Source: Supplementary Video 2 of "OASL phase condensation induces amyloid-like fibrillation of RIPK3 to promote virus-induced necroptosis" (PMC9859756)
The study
The authors use primary mouse tail fibroblasts, purified proteins and mice to test what OASL (OASL1 in mouse) does in necroptosis, an inflammatory form of cell death, during viral infection.

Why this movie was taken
It is one of a set of photobleaching (FRAP) recordings made at different times after infection; the frame label gives this one as 4 h post-infection. The live cell is an Oasl1-/- primary fibroblast re-expressing OASL1 fused to mCherry, infected with MCMV-M45mutRHIM, a mouse cytomegalovirus mutant that cannot block necroptosis. Red is presumably OASL1–mCherry. Foci were chosen using SYTO 45, a nucleic acid dye, but no separate SYTO channel is visible. The dashed white rectangle frames the area containing the part of a focus bleached with a 560 nm laser. Imaged at 37 °C on an Airyscan confocal; single panel. The printed clock runs from 00:00 (pre-bleach) to 01:59 (min:sec) over 120 frames, about 1 s per frame; the methods state 2 s intervals. Scale bar 10 µm.

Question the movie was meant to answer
How does the OASL1–mCherry signal in the bleached area behave over the two minutes after bleaching, at this stage of infection?

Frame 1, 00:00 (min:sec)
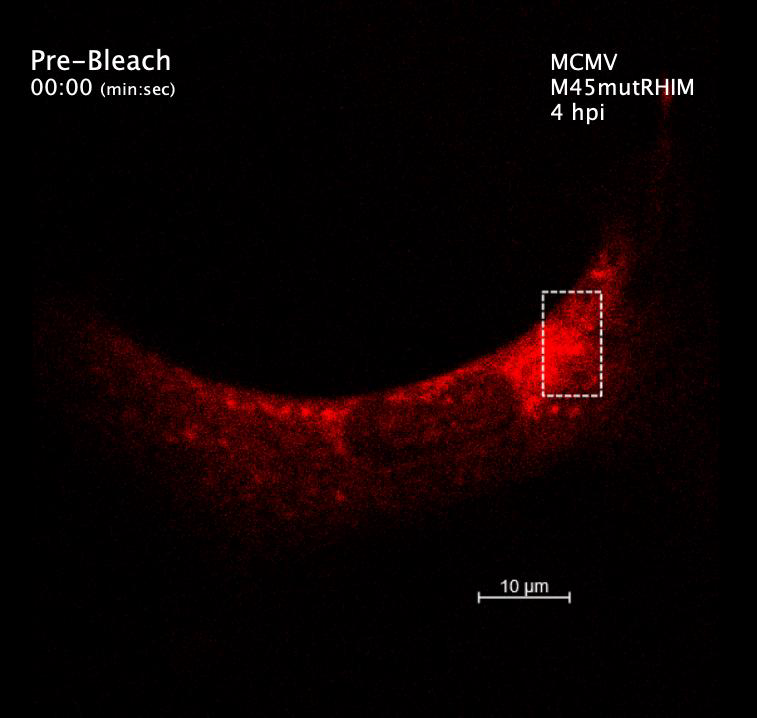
This fibroblast holds most of its brightest OASL1–mCherry in one cytoplasmic mass, several micrometres across, beside a dimmer oval that is probably the nucleus. Fainter signal fills the rest of the cytoplasm, with small puncta scattered through it and along the concave cell edge. The mass has diffuse borders, so it could be a loose condensate or simply protein crowded into a thick perinuclear region; one frame cannot separate these.

OASL1 is an interferon-induced relative of the OAS enzymes that binds double-stranded RNA but lacks their 2′-5′ oligoadenylate synthetase activity. In other work, the RHIM of viral M45 blocks ZBP1 and RIPK3 from assembling. With that RHIM mutated, ZBP1 can engage RIPK3, which phosphorylates MLKL, and MLKL then ruptures the plasma membrane. The study asks where OASL1 acts in this death. At 4 h the cell is still spread and retains its diffuse signal, with no visible swelling or rupture.

Bleaching will destroy mCherry fluorescence in part of the mass without removing the protein. Rapid refilling from the unbleached part and surrounding cytoplasm would mean that OASL1 molecules exchange freely, as in a liquid-like or soluble pool; a lasting dark area would mean they are held in a stable assembly.

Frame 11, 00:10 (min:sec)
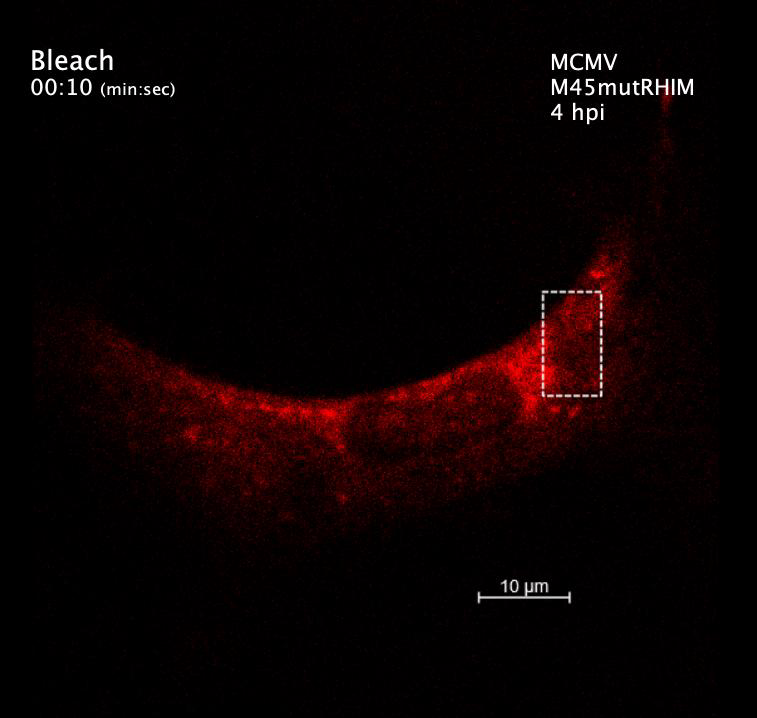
The bleach has now marked OASL1–mCherry in two places, so unmarked molecules arriving from elsewhere can be followed in both. For about nine seconds before it, the mass kept its shape and brightness. That shows a steady accumulation, but not whether individual molecules were staying or exchanging. At 00:10 the core of the mass inside the box falls to about 30% of its earlier signal, in a patch roughly 5 µm wide, while the nuclear-side flank and the puncta just outside remain bright. A second patch of similar width and depth appears at the same moment in the weaker, diffuse cytoplasm on the other side of the nucleus. It lies outside the box and was probably bleached on purpose as a reference. Losses this sudden and local fit photobleaching; the OASL1 itself is presumably still in place.

Neither patch is black. The remaining signal could be incompletely bleached protein, or soluble OASL1 that diffused back before this image was taken. The lower part of the box, at the fringe of the patch, loses about a third of its signal. The second patch matters because it will show how fast OASL1 moves through ordinary cytoplasm, against which the mass can be judged. The surviving flank is a nearby source of fluorescent OASL1 for any recovery.

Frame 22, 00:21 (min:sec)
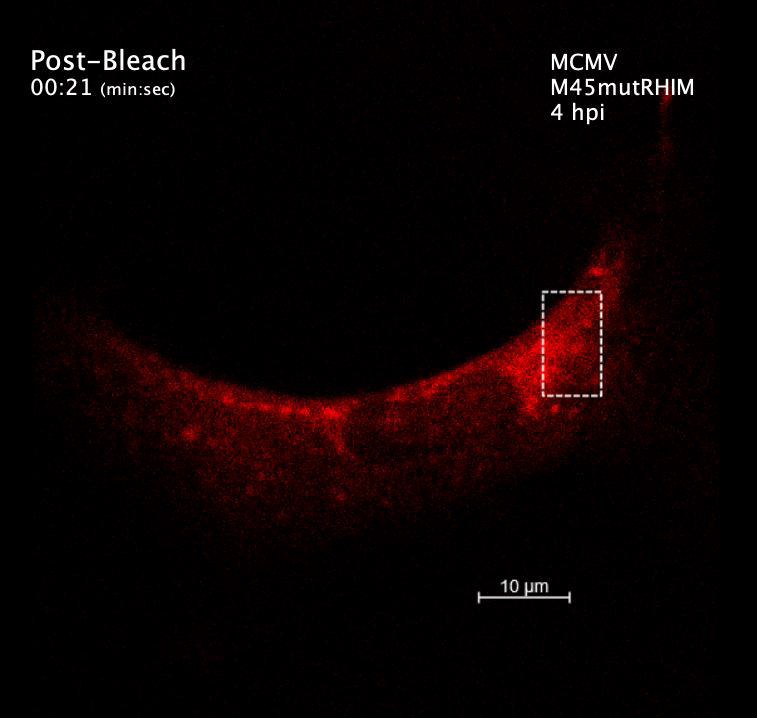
OASL1–mCherry is moving back into the bleached part of the mass within seconds, so at 4 h much of this pool exchanges instead of being locked in place. Recovery is visible by 00:11. Allowing for the fading of the whole cell, half of the gain is made about two seconds after the first bleached frame, roughly three quarters by 00:16 and about 90% by 00:21. The halves of the patch nearer to and farther from the nucleus rise almost together; the nuclear-side half ends only slightly ahead, so supply comes from around the patch and not as one advancing front. The surviving flank dims slightly as the patch brightens, which fits it giving up fluorescent molecules and argues against mCherry simply recovering from a dark state.

The second bleached patch, in diffuse cytoplasm across the nucleus, recovers over the same few seconds. OASL1 in the mass is therefore about as mobile as OASL1 in ordinary cytoplasm, and this speed gives no evidence of extra binding or of a separate condensed phase there. Inside the bleached patch, a punctum about a micrometre wide that was present before the bleach also reappears at its old place by 00:11–00:13. Something at that site keeps concentrating OASL1 while its molecules are replaced within seconds.

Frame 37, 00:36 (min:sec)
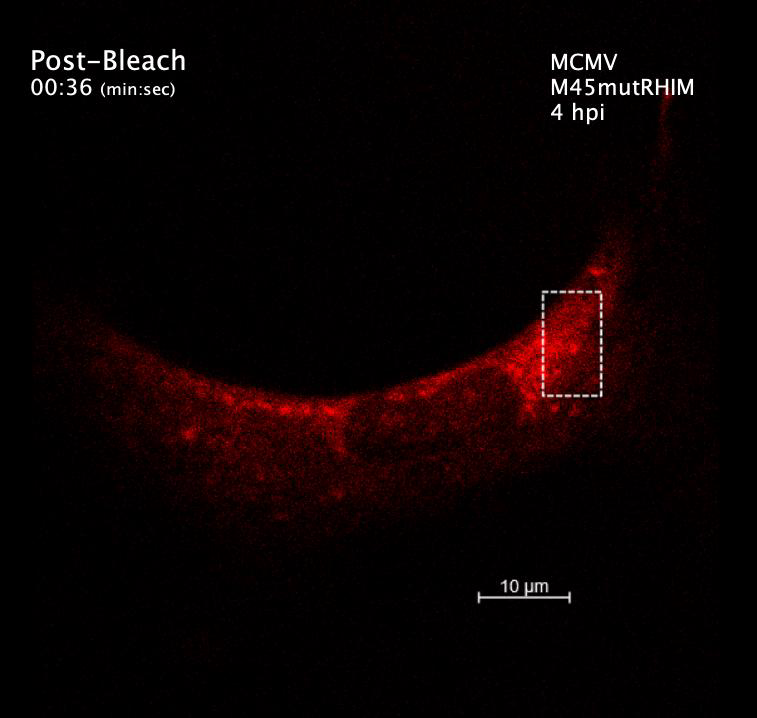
Exchange of OASL1–mCherry across the mass now produces little further net change. After the fast refilling before 00:21, the bleached patch gains only a few per cent relative to the slowly fading cell, ending at a little over three quarters of its starting level once that fading is allowed for. The nuclear-side flank, allowed the same correction, is at about nine tenths. The border between them has blurred, but the centre of the patch remains somewhat dimmer than the flank, although the two were nearly equal before the bleach.

That shortfall does not by itself prove that some OASL1 is immobile in the mass, because bleached molecules stay in the pool and dilute the fluorescent ones. The bleached patch in diffuse cytoplasm across the nucleus stops at a similar level, so whatever limits recovery is not special to the mass. A modest slowly exchanging fraction shared by both places is possible. The punctum inside the patch keeps its place and is now the brightest point there. The small puncta just outside the box also persist, but they were not bleached, so their turnover is untested. The cell shows no swelling or rupture.

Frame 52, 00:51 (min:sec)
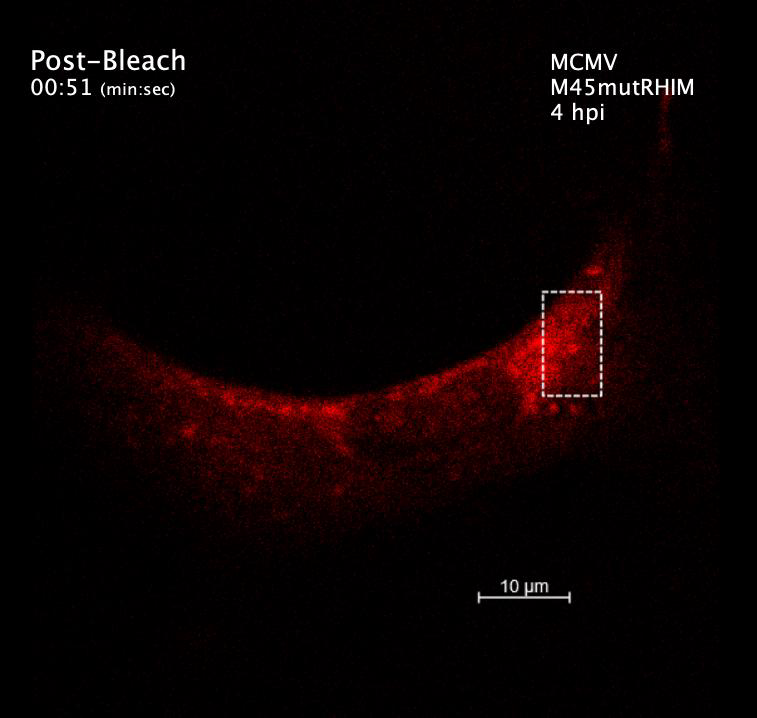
OASL1–mCherry has reached a near-steady distribution: molecules are presumably still exchanging, but arrivals and departures now roughly balance. From 00:36 to 00:51 the refilled centre of the mass loses only a few per cent, the same as the cell as a whole, so relative to the cell it holds at a little over three quarters of its starting level. The early recovery was therefore a fast phase, with no obvious slow one following it over these 15 seconds.

The lower part of the box, away from the concave cell edge, is dimmer than the adjoining flank. Most of this difference was there before the bleach, when it held about half as much signal, so less OASL1 or thinner cytoplasm is the main reason. The fringe of the bleach then removed about a third of its signal, and little has come back: it stands near three quarters of its starting level after allowing for fading, much like the centre. The whole patch therefore seems to have levelled off together, and the lower part need not be a special immobile zone. The unbleached puncta beside it keep nearly the same positions, so they are probably tethered or sit in crowded cytoplasm, though this says nothing about turnover inside them.

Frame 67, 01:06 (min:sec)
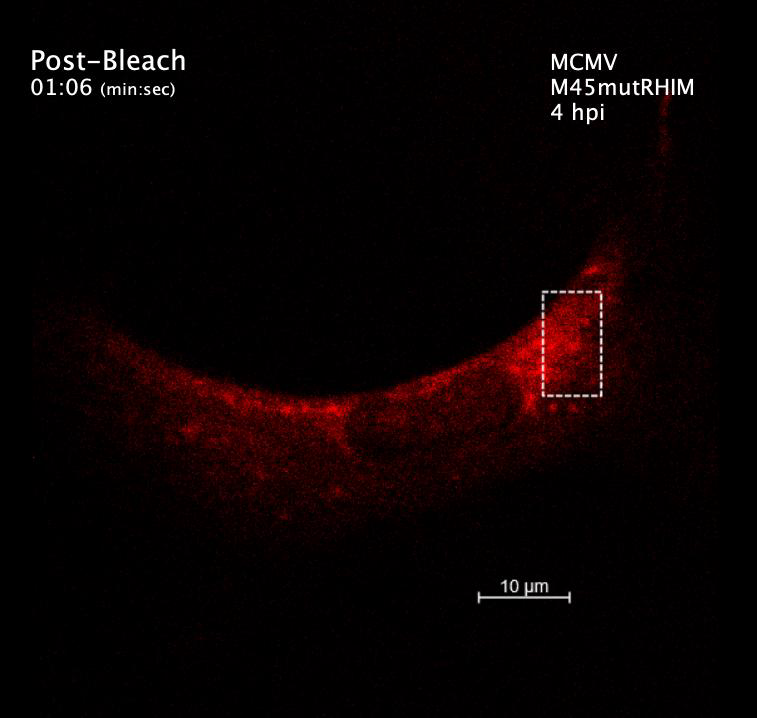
The OASL1–mCherry pool shows no further recovery from 00:51 to 01:06. The refilled area and the rest of the cell fade together by roughly 4%, probably from repeated imaging, so relative to the cell the bleached area is level. Exchange probably continues unseen, because fluorescent and bleached molecules are now mixed. The lower part of the box remains dimmer than the nuclear-side flank, as it was before the bleach.

The small bright punctum near the centre of the box persists through the interval. It lies inside the bleached patch and was there before the bleach, so the fluorescent OASL1 in it now must have arrived afterwards. It is a local site that concentrates the protein while letting it turn over, as a dynamic granule would; its contents are unknown. The neighbouring oval shows a smooth outline and weaker signal at 01:06, supporting its identity as a nucleus that largely excludes OASL1. The cell keeps its shape, with no sign of membrane rupture.

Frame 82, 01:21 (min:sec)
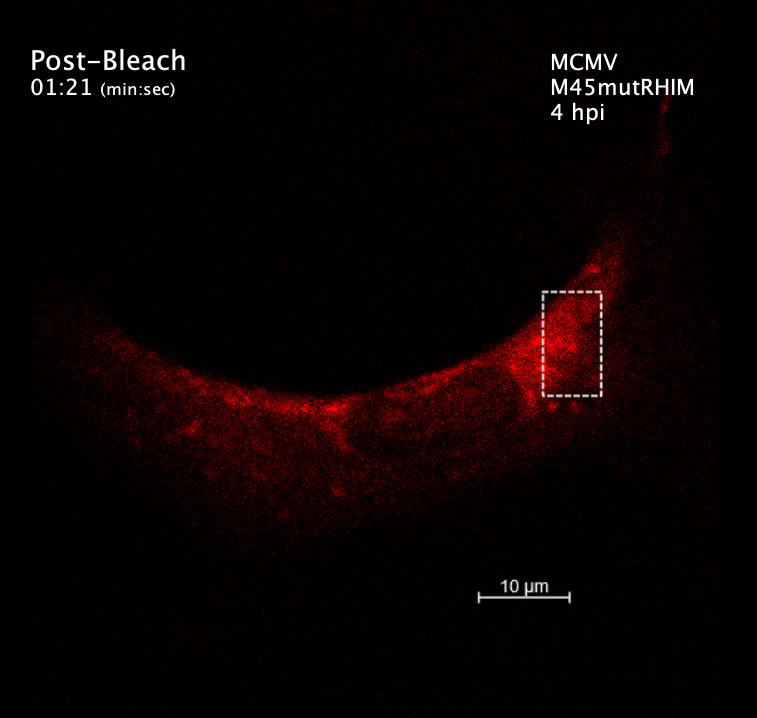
The OASL1–mCherry pool stays level relative to the cell between 01:06 and 01:21: the refilled area and the nuclear-side flank each dim by about 4%, and so does cytoplasm far from the box. This fading is real and cumulative. The cell has lost about a fifth of its signal since the start, most likely to imaging, so a small slow recovery would be hidden in the raw images. Allowing for the fading, the bleached area stays at a little over three quarters of its starting level and no second phase appears. The patch bleached in diffuse cytoplasm across the nucleus is at the same level, so the match between mass and ordinary cytoplasm persists.

The punctum at the centre of the box remains at nearly the same place, although its outline flickers in single frames. Relative to the fading cell it is as bright as before the bleach, so this site has replaced its OASL1 more completely than the area around it. The nearby puncta outside the box persist, and the cell shows no swelling or rupture.

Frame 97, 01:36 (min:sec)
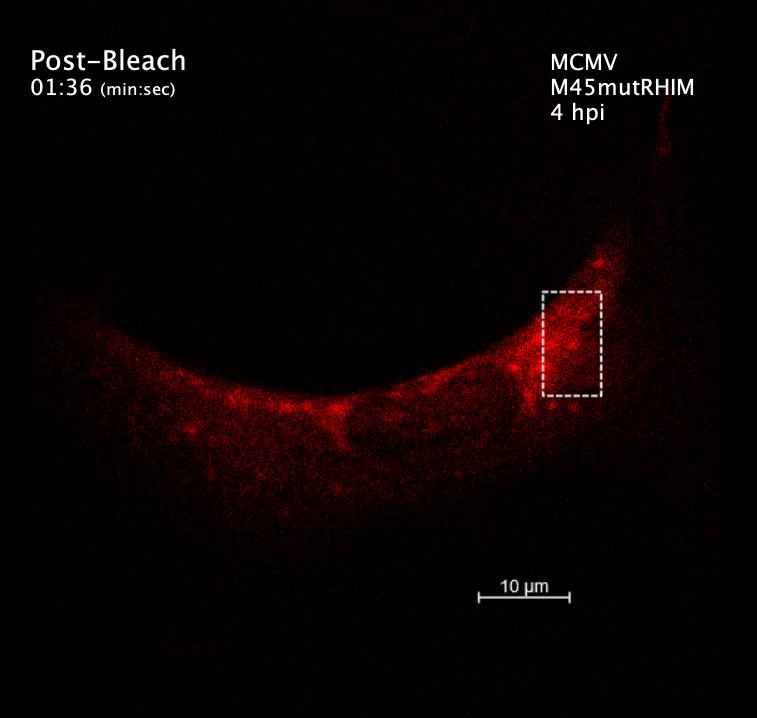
The OASL1–mCherry pool shows no new recovery from 01:21 to 01:36; the fixed box instead loses slightly more signal than the cell as a whole. Slow movement probably explains this extra loss. Since the start, the concave edge beside the mass has crept outward by nearly a micrometre, and the mass and its puncta have shifted by a few tenths of a micrometre, while the nucleus has hardly moved. The punctum inside the box, followed as it shifts, keeps its brightness relative to the cell, so its OASL1 is not being lost. A small slowly exchanging fraction could still be hidden.

A small dark gap on the side of the box away from the nucleus is now clear between the punctum and the brighter area near the edge. This place was already somewhat dimmer than its surroundings before the bleach, which supports an organelle or vesicle that excludes the protein, or simply thinner cytoplasm. It is relatively darker now, partly because it lay in the bleached patch and probably partly because the mass has shifted away from it. A little bound, bleached OASL1 is also possible. The unbleached puncta below the box persist, and the fibroblast still shows no swelling or rupture.

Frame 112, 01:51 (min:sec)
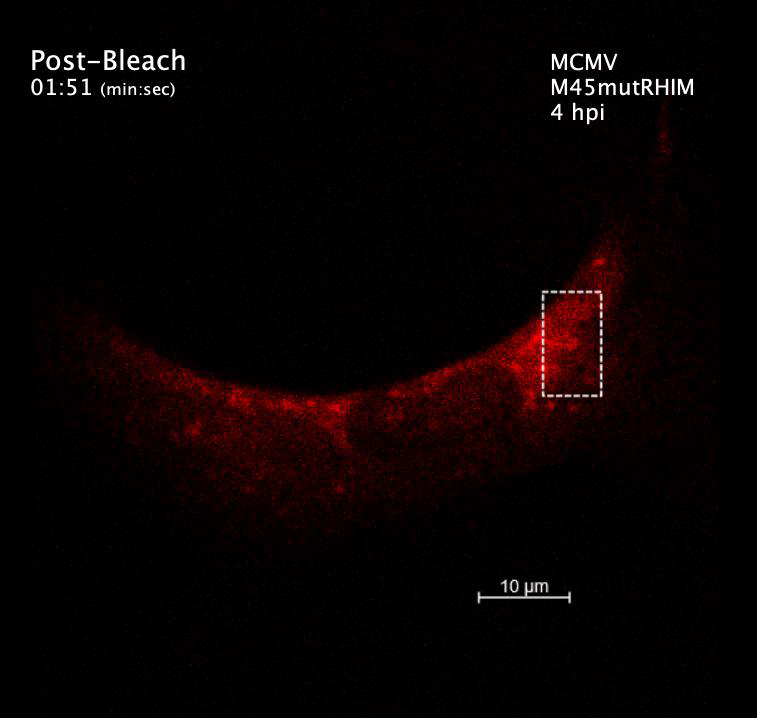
The OASL1–mCherry pool gains nothing from 01:36 to 01:51; the whole cell continues to fade, and the fixed box fades a little faster as the mass creeps toward the concave edge. The punctum inside the bleached patch, which moves with the mass, holds its brightness relative to the cell, so the extra loss is better read as movement than as OASL1 leaving. About 90 seconds have passed since the fast refilling without an obvious second phase. Most OASL1 that could exchange probably did so in the first ten seconds or so, and any tightly held part is a minority.

The dark gap on the side away from the nucleus is still recognisable, though its outline varies with noise. An excluded organelle or thin cytoplasm fits its dimness before the bleach, but some bound, bleached protein remains possible.

In this one cell at 4 h, OASL1 is therefore concentrated but mostly mobile, with no detectable difference from OASL1 in the diffuse cytoplasm. If it forms more solid assemblies later in infection, recordings from those times should show slower or less complete refilling. The fibroblast shows no swelling or rupture.

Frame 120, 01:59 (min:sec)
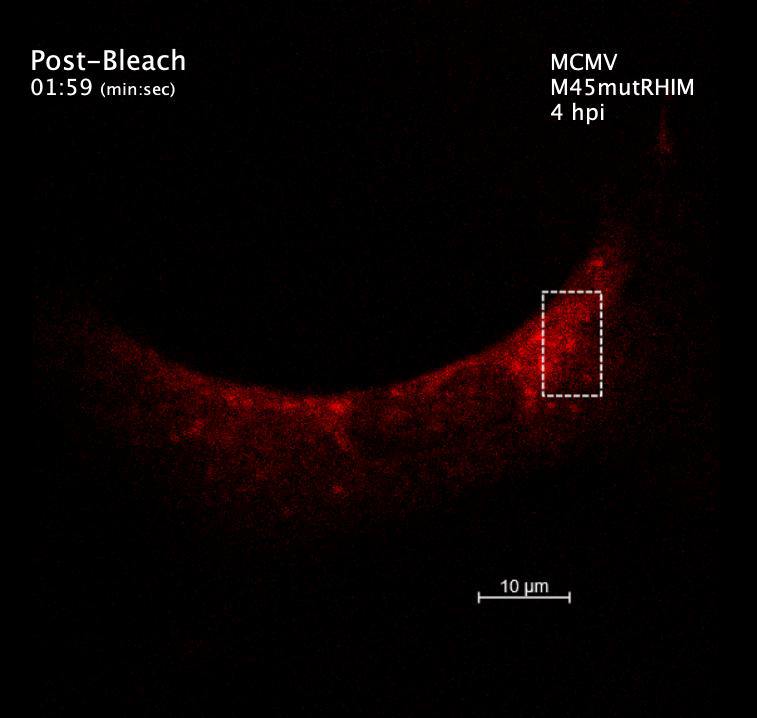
The OASL1–mCherry pool ends the recording without further recovery. The cell has faded to about 70% of its starting signal, and the bleached area to about half of its own; allowing for the fading it stands at roughly 70%, slightly lower than earlier, probably because the mass has crept toward the concave edge and partly out of the fixed area. The punctum that refilled inside the box, the dark gap beside it and the fainter unbleached puncta below all persist.

For this cell at 4 h, the OASL1 that could exchange was replaced mostly within about ten seconds on the printed clock, or roughly twice that if the frames were really 2 s apart. The patch bleached in diffuse cytoplasm behaved the same way. The large mass is therefore most simply a place with more OASL1, such as thick perinuclear cytoplasm, in which the protein moves as it does elsewhere; weak, brief binding is possible but is not needed. The refilled punctum is the better candidate for a site that holds OASL1 by reversible contacts. The movie does not show what OASL1 binds, or whether RIPK3 or ZBP1 is present. The fibroblast remains spread without visible swelling or rupture, so this mobile state precedes any visible lysis of this cell.

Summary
OASL1, an interferon-induced protein that binds double-stranded RNA, is concentrated beside the probable nucleus of this infected fibroblast, with weaker signal and small puncta elsewhere in the cytoplasm (00:00). The accumulation was steady until, at 00:10, a bleach reduced mCherry fluorescence to about 30% in two patches: the core of the mass inside the box, and an equally wide patch of diffuse cytoplasm across the nucleus. Both refilled together. Half of the gain came within about two seconds and about three quarters by 00:16, and both levelled off at a little over three quarters of the starting signal once fading of the whole cell is allowed for. A punctum inside the boxed patch, present before the bleach, reappeared in place by about 00:13 and stayed to the end.

The mass therefore persists while most of its molecules turn over, at a speed not distinguishable from that in ordinary cytoplasm. From about 00:36 to 01:59 there was no further recovery; the cell faded to about 70% of its starting signal, probably from imaging, and the concave edge beside the mass crept outward by about a micrometre. In other work, necroptosis with this mutant virus runs through ZBP1, RIPK3 and MLKL; none is visible here, and the cell stays spread without swelling or rupture.

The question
OASL1–mCherry in the bleached area recovers quickly and substantially, but not to its starting brightness. The loss is clear at 00:10 and most refilling occurs by 00:16–00:21. Later frames show no second phase, only a decline in raw brightness that follows the fading of the cell and, after about 01:25, slow movement of the mass. At 4 h, most of this pool is mobile.

The qualitative answer is clear, but the numbers are for one cell. They depend on a limited fluorescent pool and a display slightly clipped before the bleach, and the clock and stated 2 s interval disagree. Rapid recovery does not show that the mass is a liquid-like condensate, because plain cytoplasm recovered just as fast. In the study's 6 h recording, a compact round focus refilled with a half-time of about ten seconds or more while bleached cytoplasm in the same cell took about two. At 8 h recovery was slower again and had not clearly levelled off, but cytoplasm beside that focus was equally slow. These are single cells with different foci, so they only suggest slowing during infection.

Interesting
The refilled punctum near the centre of the box is the clearest sign of a site that concentrates OASL1 while exchanging it within seconds. Confidence is high that it persists and refills, and low for what it is; it might be an RNA granule. Imaging SYTO 45 or viral RNA with OASL1 and bleaching single puncta would test this.

The large mass has diffuse borders and behaves like the cytoplasm across the nucleus, so it may be thick perinuclear cytoplasm and not an assembly. Confidence is moderate. Free mCherry imaged and bleached in the same region, and an RNA-binding mutant of OASL1, would distinguish them.

Recovery stops below the starting level in both patches, and a small gap on the side away from the nucleus stays dark. A slowly exchanging fraction, loss of fluorescent molecules from the pool, or an organelle that excludes OASL1 could contribute; the gap and the lower part of the box were already dimmer before the bleach. Confidence is low. Local recovery curves that follow the moving cell, with an organelle marker, would help. The unbleached puncta below the box stay close to their places and fade with the cell; their turnover remains untested.

